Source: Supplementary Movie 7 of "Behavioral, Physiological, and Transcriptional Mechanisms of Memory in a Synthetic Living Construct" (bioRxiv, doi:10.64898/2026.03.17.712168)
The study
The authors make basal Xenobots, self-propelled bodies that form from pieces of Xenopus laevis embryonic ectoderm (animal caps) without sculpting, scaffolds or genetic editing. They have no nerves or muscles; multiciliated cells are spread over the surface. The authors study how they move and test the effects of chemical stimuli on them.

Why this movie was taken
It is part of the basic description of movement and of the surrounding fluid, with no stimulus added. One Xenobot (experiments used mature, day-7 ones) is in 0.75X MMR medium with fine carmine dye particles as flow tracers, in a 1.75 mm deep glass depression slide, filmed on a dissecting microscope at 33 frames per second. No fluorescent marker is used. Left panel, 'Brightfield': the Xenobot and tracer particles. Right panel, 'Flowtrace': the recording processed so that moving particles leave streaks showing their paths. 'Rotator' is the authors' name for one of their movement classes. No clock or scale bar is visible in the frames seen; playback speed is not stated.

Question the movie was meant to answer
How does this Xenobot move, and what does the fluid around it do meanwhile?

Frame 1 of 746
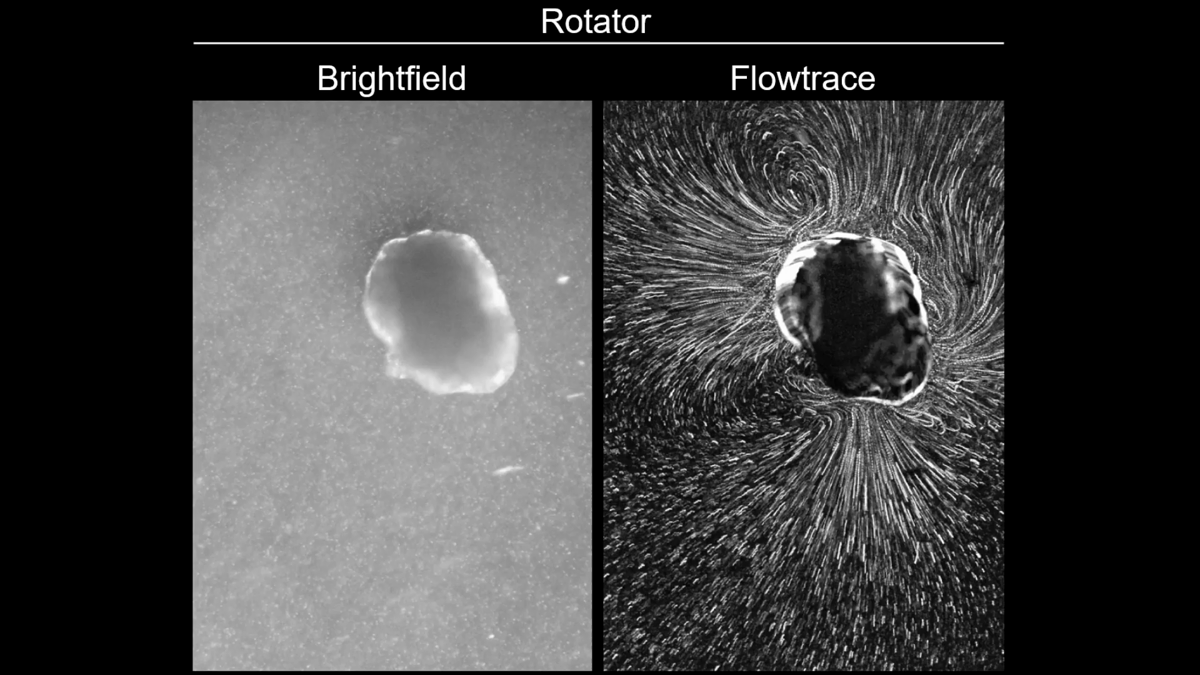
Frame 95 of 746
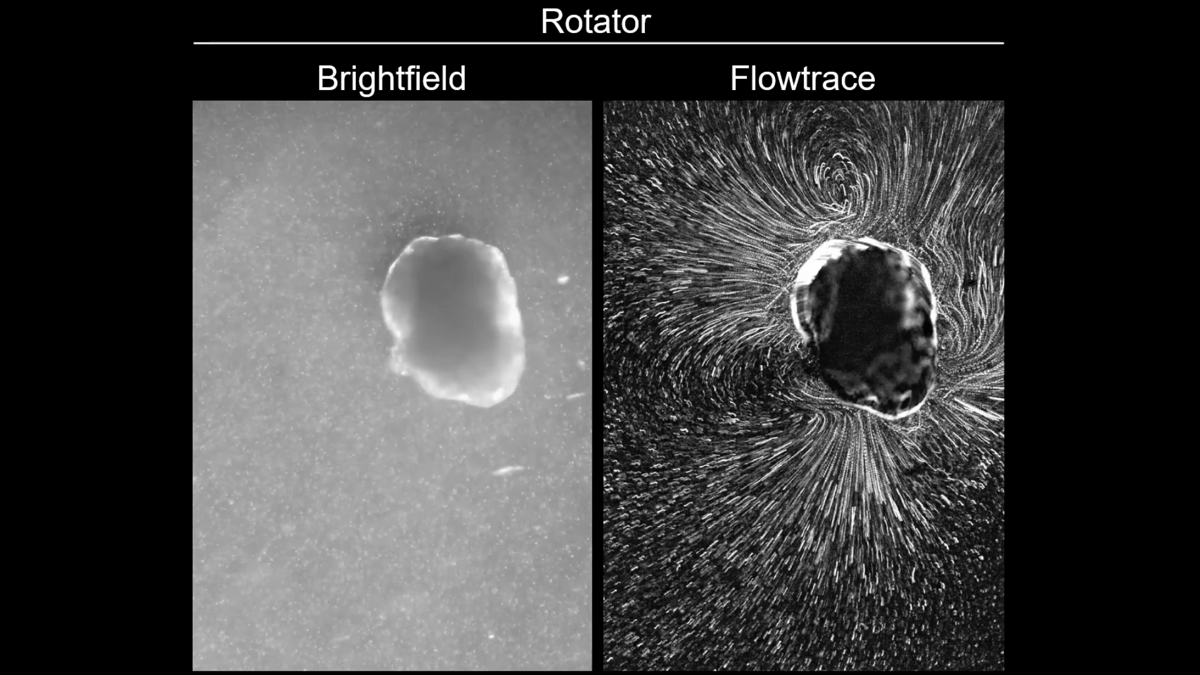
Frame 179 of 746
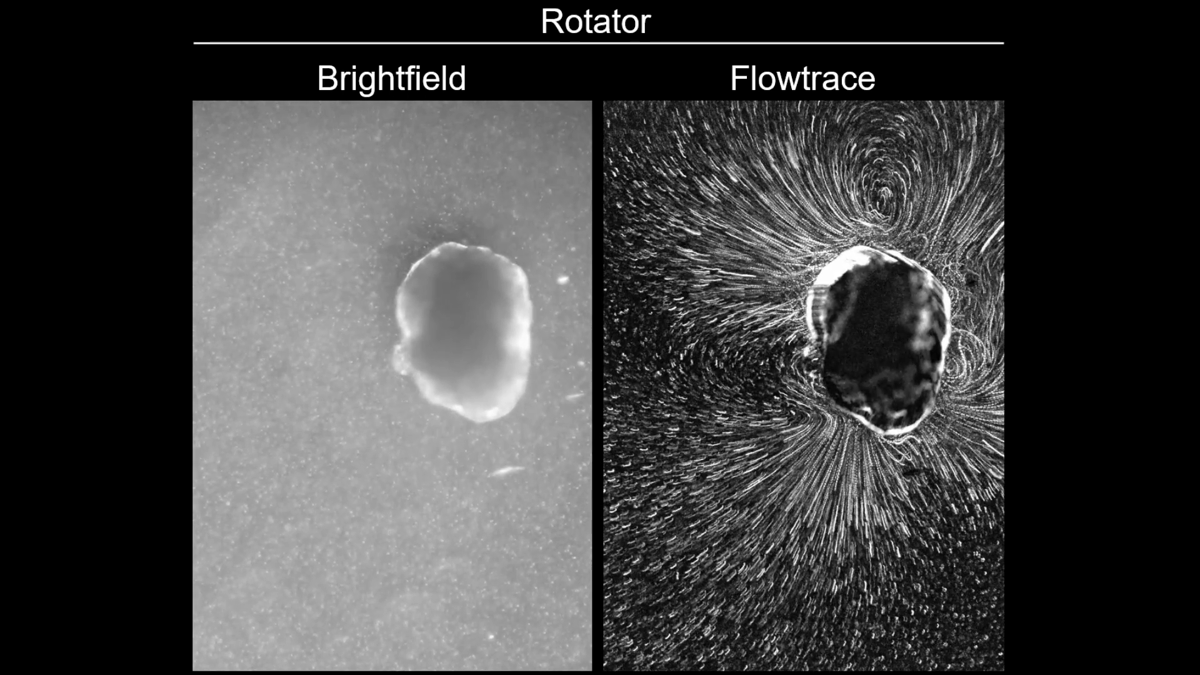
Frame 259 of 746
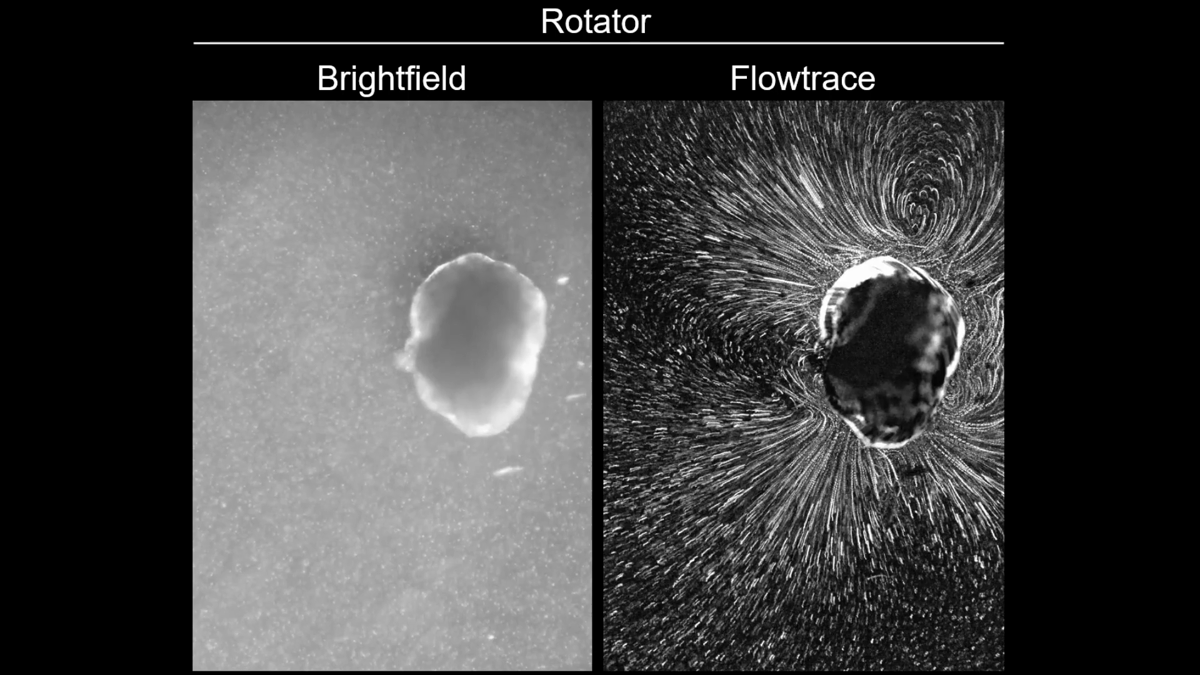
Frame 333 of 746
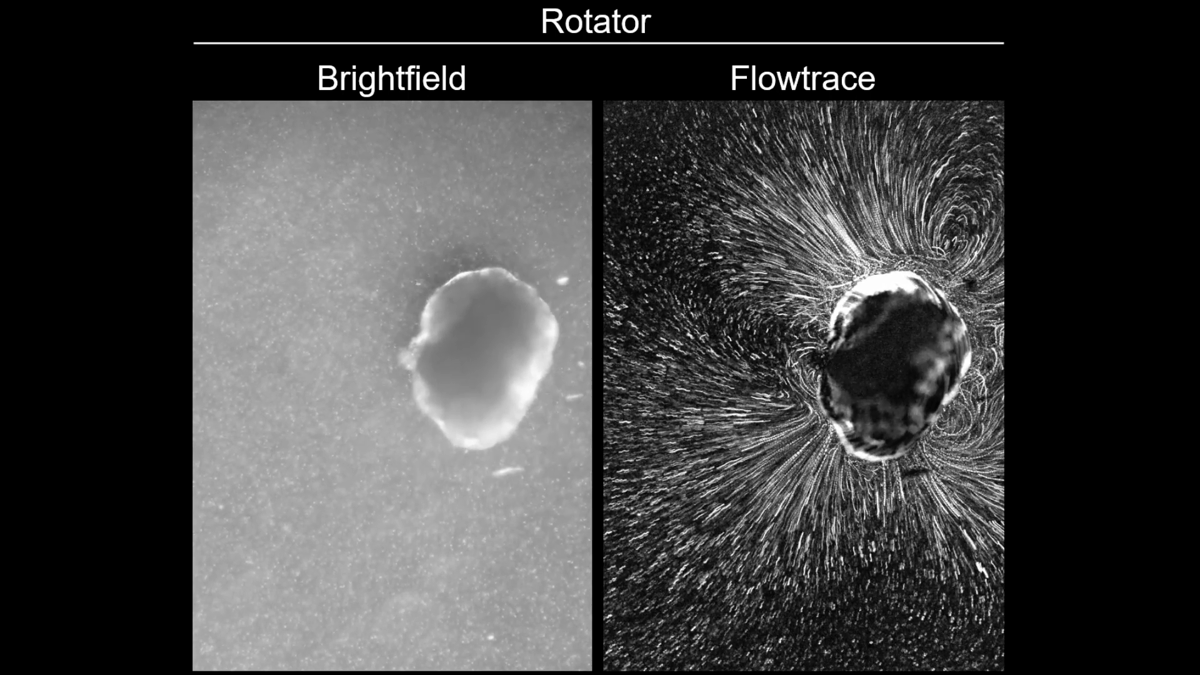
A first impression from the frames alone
The Xenobot turns almost like a door hinged at the knob. Seen: the knob stays within a small fraction of a body length while the body centre sweeps an arc around it, from the upper side of the knob to below it. The knob-to-centre distance changes little, and the line between them turns by about as much as the body (roughly 120°). Known: a free body under constant ciliary thrust and torque also circles a fixed point. Inference: nothing requires that point to fall on a visible surface feature, so the match suggests a mucus or debris tether, or light dish contact, as well as chance. If tethered, this 'rotator' may be a partly anchored swimmer, and its motion class could depend on adhesion and not only on cilia layout. The small knob shift noted around frame 259 argues against a rigid pin but not a soft tether.

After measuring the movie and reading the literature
Xenobot swings around its edge; tether unproven
In one movie of one cilia-driven Xenobot, the body swings around a small knob on its edge, but the turning centre drifts from one side of the knob to the other and the knob slips, so a rigid hinge is ruled out while a soft attachment and free circling cannot be told apart.

The tests that would settle this (side view, lifting the body, removing the knob, staining for mucus) cannot be run on a movie. What follows is one Xenobot over a third of a turn.

A basal Xenobot swims with cilia on its surface. This one carries a small lump in a notch, and the first reader saw it swing round that lump like a door. The description holds. The knob stays within 22 px, 0.12 body length, while the body centre moves up to 108 px; stationary specks shift 1.4 px. Over the whole clip no point on the outline is stiller. Constant knob-to-centre distance and equal turning angles, also cited, are true of any rigid body.

A rigid hinge does not hold. With the knob masked out, the rotation centre moves about 34 px: 18-22 px from the knob early, 6-8 px later. Image registration has it passing from below the knob to above it; ellipse tracking shows a smaller shift. The knob slips in 8 of 8 overlapping windows, and in the first half other edge points are much stiller.

What holds the body near the knob is undecided. A free swimmer with steadily changing velocity fits the full path to 1.1 px, against 6.4 for a hinge at the knob, but with six parameters against two. Against that reading, a hinge fitted to the first half predicts the second better, 9.7 against 12.6 px; trained on 65%, they are level. I therefore lowered free circling from 80% to about 62%, leaving about 32% for a soft tether or sliding contact. No strand is visible and the body speeds up by half without a release.

One spinner movie keeps a stable centre 0.1 body length from its middle without a visible anchor; one arcer has a radius of 0.6-1.2 body lengths. Neither is a rotator, so the pattern is not shown to repeat.

The knob lies beside the weakest flow, about 0.17e-5 m/s against up to 6.5e-5 (approximate alignment), and Fig 2C marks minimal flow there. That a bare notch both shapes the turn and collects debris is my inference, untested. Figs 1, 2, 3 and 7 show no rotation centre, and the supplement has no match for attachment terms.

The nearest opened paper reports rotational motion in the same construct; Anthrobot circling is linked to cilia asymmetry, and tethered against free circling is known in sperm. New here is only the measured, wandering centre in one rotator.

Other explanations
Soft tether or mucus strand at the knob, about 17%. For: excursion only 0.12 body length, knob the stillest edge point, best hold-out prediction from half the path, centre within 6-8 px of the knob later. Against: no strand visible in enlarged frames, centre 17-22 px off early, continuous slip, body speeds up by about half with no release seen. The knob's offset relative to the body centre goes from 13.5 px away, to 4 px toward, to 9.6 px away, so no steady pull in one direction.

Light frictional contact with the glass near the notch, about 15%. For: a sliding contact allows a migrating centre near the notch; projected area grows about 8% and the knob emerges, suggesting tilt, although the knob and a speck inflate the mask. Against: no direct evidence; height is not measurable.

Rigid pin, about 1%. Rejected by the 22 px knob path and the shifting centre.

Tracking or stage artefact, about 5%, mainly for the late part of the wander. Specks shift 1.4 px and three methods agree on direction, but late angle differs by about 10 deg between methods.

Ambient flow drifting a circle fits to 1.2 px and is counted within free circling.

Chance location: about 7-9% of the outline lies within 20 px of the rotation centre. Not negligible for one conspicuous feature, not compelling against chance in one animal.

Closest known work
Nearest opened: PMC12015265 (basal Xenobot transcriptomics, passages). Same construct: day-7 basal Xenobots show 'characteristic rotational motion' that becomes linear/arcing after vibration. No rotation centre in the passages read.

PMC10811512 (Anthrobots, opened at passages): circular and linear movers, with circling linked to asymmetric cilia distribution. Same kind of explanation; no pivot at a surface feature in the passages read.

PMC4354980 (mouse sperm, opened at passages): free circling and spinning about a loose attachment are distinguished, with a release seen. Nearest to the tether reading; no release is seen here.

Not opened, abstract only: PMC5680276 (human sperm rotating about a tethering point); PMC8479359 (asymmetric L-shaped microswimmers).

Left as new: one measured rotation centre in one rotator, lying near a surface knob and a weak-flow sector and wandering about 34 px.

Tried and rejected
- Earlier verdict of 80% for free circling was lowered after the hold-out test favoured the hinge from half the path.
- First segmentation failed on at least one frame, redone; first arcer run failed, rerun with a wider mask.
- Constant-velocity free swimmer over the whole path: 5.2 px rms, no better than a fixed pivot.
- Pivot sliding linearly in the body: 1.3 px; same motion described differently, does not separate mechanisms.
- Fluid force balance as a tether test not attempted: nearby wall, unknown height.
- Movies 13-16 not opened (limit of five), so no other close-up rotator was measured.

